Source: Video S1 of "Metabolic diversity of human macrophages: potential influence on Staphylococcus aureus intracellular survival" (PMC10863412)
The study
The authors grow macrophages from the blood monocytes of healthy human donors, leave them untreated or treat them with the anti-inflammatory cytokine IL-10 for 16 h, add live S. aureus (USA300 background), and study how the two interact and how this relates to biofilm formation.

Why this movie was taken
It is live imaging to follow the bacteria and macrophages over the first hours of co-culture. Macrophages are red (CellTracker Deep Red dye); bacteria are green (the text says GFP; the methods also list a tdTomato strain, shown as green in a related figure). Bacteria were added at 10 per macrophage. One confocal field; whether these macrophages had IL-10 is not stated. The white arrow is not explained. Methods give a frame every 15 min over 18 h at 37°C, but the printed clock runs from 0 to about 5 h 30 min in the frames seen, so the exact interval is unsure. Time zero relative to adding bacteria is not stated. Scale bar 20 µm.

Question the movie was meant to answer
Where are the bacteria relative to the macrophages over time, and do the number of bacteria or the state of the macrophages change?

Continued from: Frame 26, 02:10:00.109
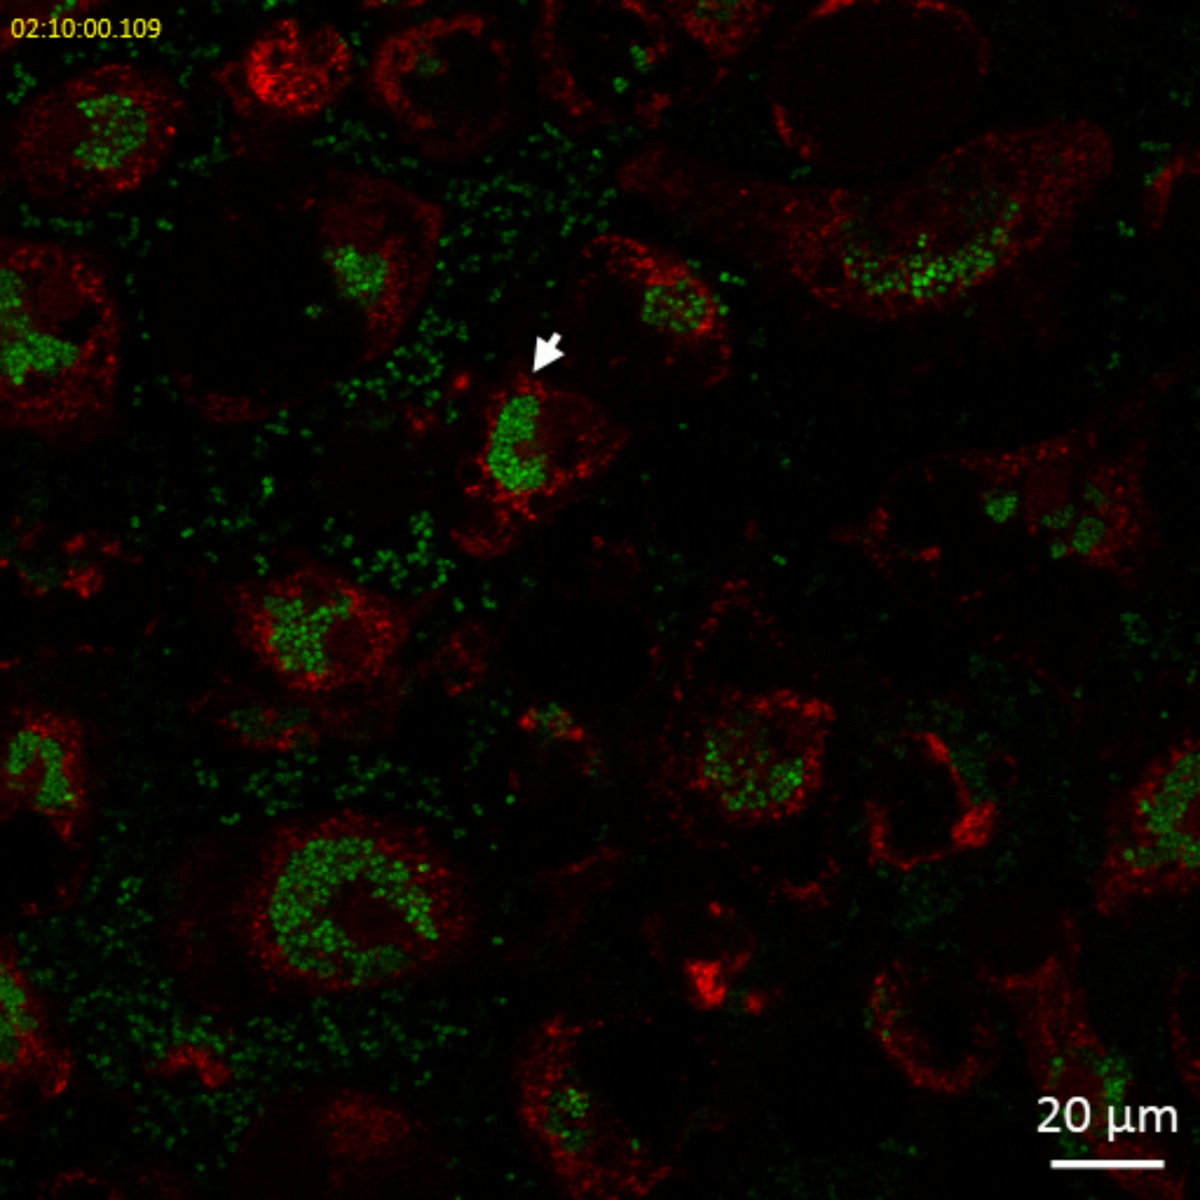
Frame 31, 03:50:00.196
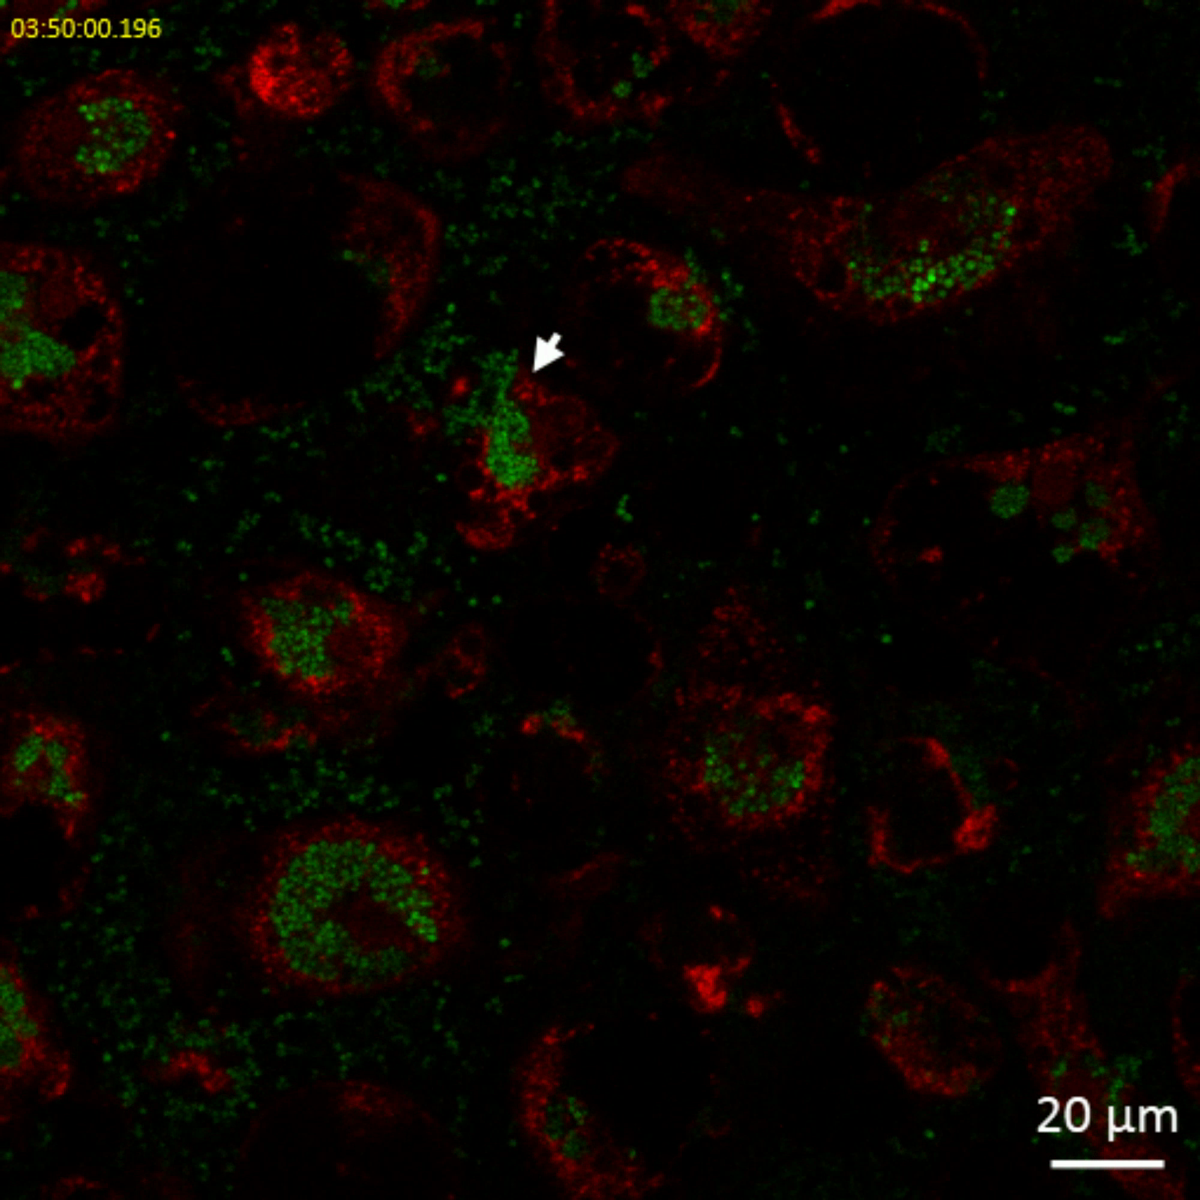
The arrowed macrophage has broken open and is releasing its *S. aureus*, so the arrow most likely marks this escape rather than the uptake or growth I suggested. At 02:30 a few cocci bulged past the upper end of its packed crescent. By 02:50 that end had come apart and loose cocci were already streaming into the extracellular field; the stream was denser at 03:10 and changed little afterward. Because *S. aureus* is non-motile, the cocci probably spilled through a ruptured membrane, perhaps pushed by continued division, while dye fragments and the nuclear outline stayed in place.

Other macrophages fail more quietly. The large pale left cell gradually lost its tight patch of cocci from the section, with no visible burst, and the ballooned upper-right cell lost its remaining internal dye.

Most dyed cells, including the large one below centre, barely moved or changed load. CellTracker binds cell proteins, so retained dye does not prove viability; many are probably dead or dying. Extracellular fields show no clear further increase, suggesting that growth in this section has slowed.

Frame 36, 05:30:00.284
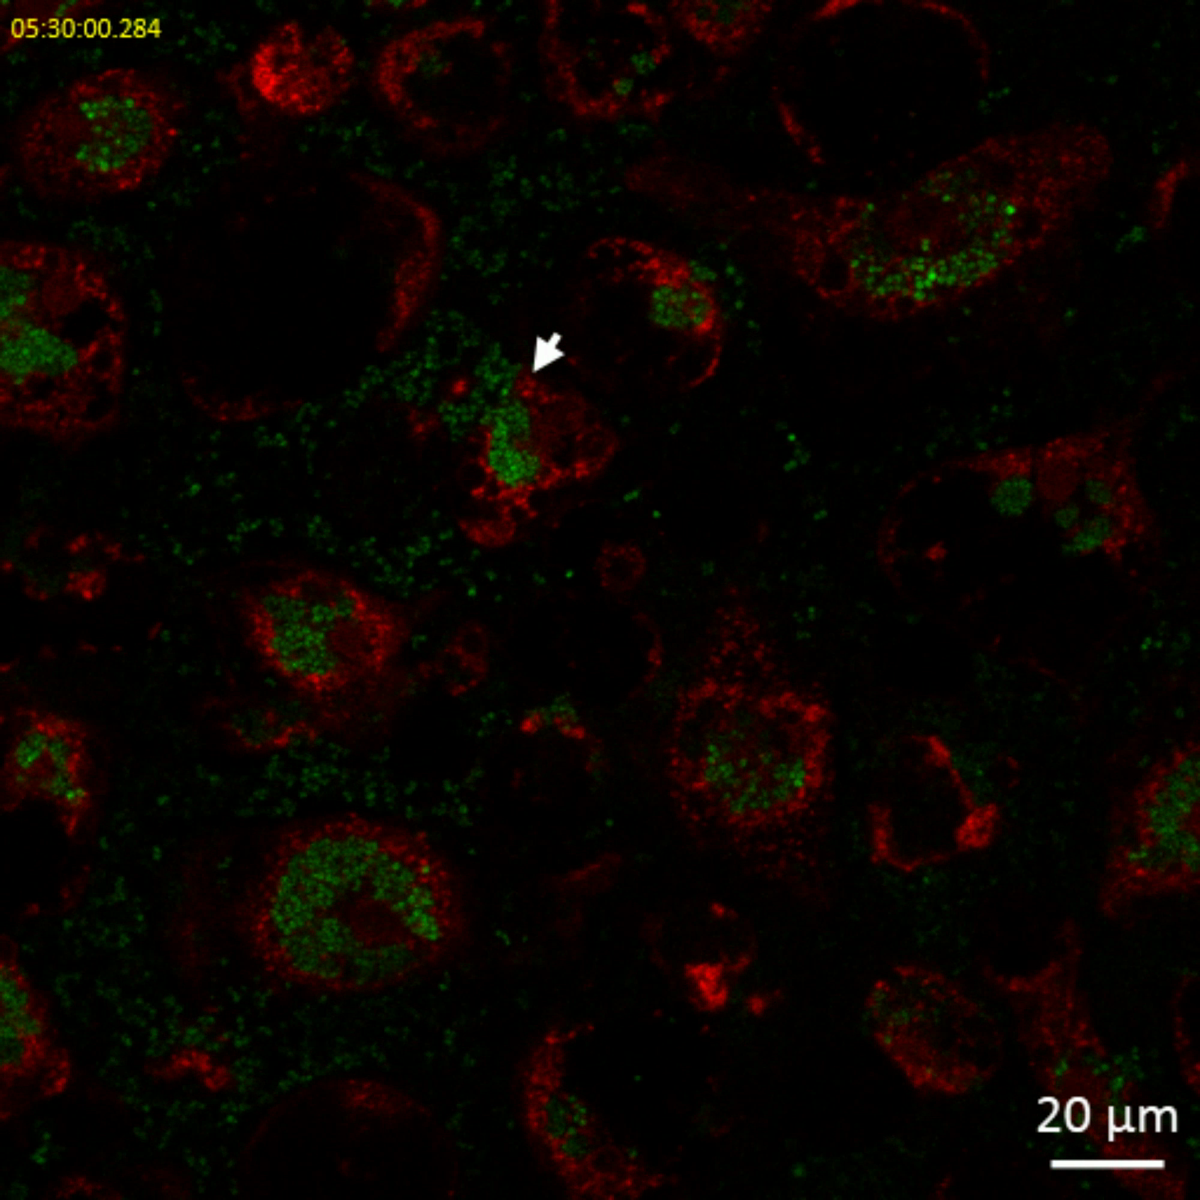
The system has nearly stalled: the macrophages look like inert shells, and the *S. aureus* population in this section is no longer clearly growing. Over 100 min the dyed cells, including the heavily loaded one below centre, kept almost the same outlines and bacterial loads and took up no visible neighbouring cocci. Live macrophages ruffle and reshape, as these did earlier, so this stillness strengthens the view that most are dead, with protein-bound dye marking their remains.

Release from the arrowed macrophage continued only slowly. Its upper cocci loosened and spread a little, while its lower part stayed packed beside the nuclear outline, which fits passive spilling from an open cell. The large pale left cell lost its last few cocci from the section and some remaining dye.

Growing *S. aureus* can double in under an hour, so the nearly constant extracellular fields suggest slowed growth, perhaps from nutrient or oxygen depletion, although growth above this section would be missed. Persisting fluorescence does not prove the cocci are viable.

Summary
Human macrophages engulf *S. aureus* by phagocytosis. Here they contained the bacteria only temporarily, then failed and lost them. While the clock still read zero, cocci settled onto intact, mobile macrophages, which took up single cocci and then packets until almost none remained outside. Internal loads kept rising and formed crescents around nuclei with few free cocci left, which suggests replication inside phagosomes. In other work macrophage killing reaches a ceiling at similar bacterial doses [PMC4778410]; this movie does not measure killing. Before the clock started, some macrophages abruptly lost dye, including a touching pair together. By 30 min others had swollen into pale domes and loose cocci had reappeared, fitting membrane rupture by bacterial leukocidins or host lytic death, though no marker separates these. Free cocci about tripled by 1 h 10 min, then levelled by about 2 h 10 min, probably through division on released nutrients plus continuing escape. The arrowed macrophage opened between 2 h 30 and 2 h 50 min and spilled its cocci. From 3 h 50 to 5 h 30 min the remaining cells barely moved and bacterial counts were nearly constant.

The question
The movie answers this partly. Bacterial location is clear: first scattered outside and against macrophages, then about four in five within cell outlines by frame 8 and nearly all by frame 14, and finally about half in clear extracellular gaps after 2 h. Distinguishable cocci rise from about 30 in frame 2 to about 1,300 in frame 16, then stay near 850 to 950 in the late frames; packing, dimming and the single section make these undercounts. Settling, division and release are not separated. Macrophage state changes from intact and mobile to swollen, dye-depleted or still. Death is inferred, since no viability marker was used and retained dye does not prove life. The clock advances 20 min per frame once running and probably just shows times before its zero as zero. If the spacing was constant, the first 19 frames cover about six hours and the early rise in cocci, about 1.6-fold per frame, doubles in roughly half an hour, settling included. IL-10 status is unknown, and no matrix marker tests for biofilm.

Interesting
1. Bacterial load does not predict when a macrophage fails. The most heavily loaded cell, below centre, kept its dye and outline to 5 h 30 min, while other heavily loaded cells (top edge, angular, spindle-shaped) and lightly loaded ones failed. Across 26 cells, load before the collapse was unrelated to dye kept later (rank correlation about 0.1). I am moderately sure, since this is one field. Secreted toxin and host sensitivity may matter more than load. Tracking load against propidium iodide entry, with leukocidin mutants and gasdermin D inhibition, would test it.

2. Several late macrophages have a large dye-free space with granular cytoplasm pressed to one side. These spaces held dilute dye earlier and lost it over about 20 to 40 min, while granular dye remained. That favours a swollen cell or bleb leaking soluble contents over a vacuole that excluded dye from the start. In pyroptosis, soluble proteins escape while organelles stay in the corpse [PMC10611922], but this movie cannot name the death pathway. Membrane and lysosome markers with z-stacks would distinguish them.

3. Cocci inside macrophages at 30 min are brighter than most outside, and at 1 h 30 min those in the cell below centre are about twice as bright as free cocci and look wider (about 1.4 against 1.1 to 1.25 µm). Intracellular cocci had brightened while their hosts were intact. They could be swollen by stalled division or express more reporter; tight packing inflates apparent width, and out-of-focus free cocci look dimmer, so I am unsure. Cell-wall pulse labelling, a division reporter and z-stacks would test this.

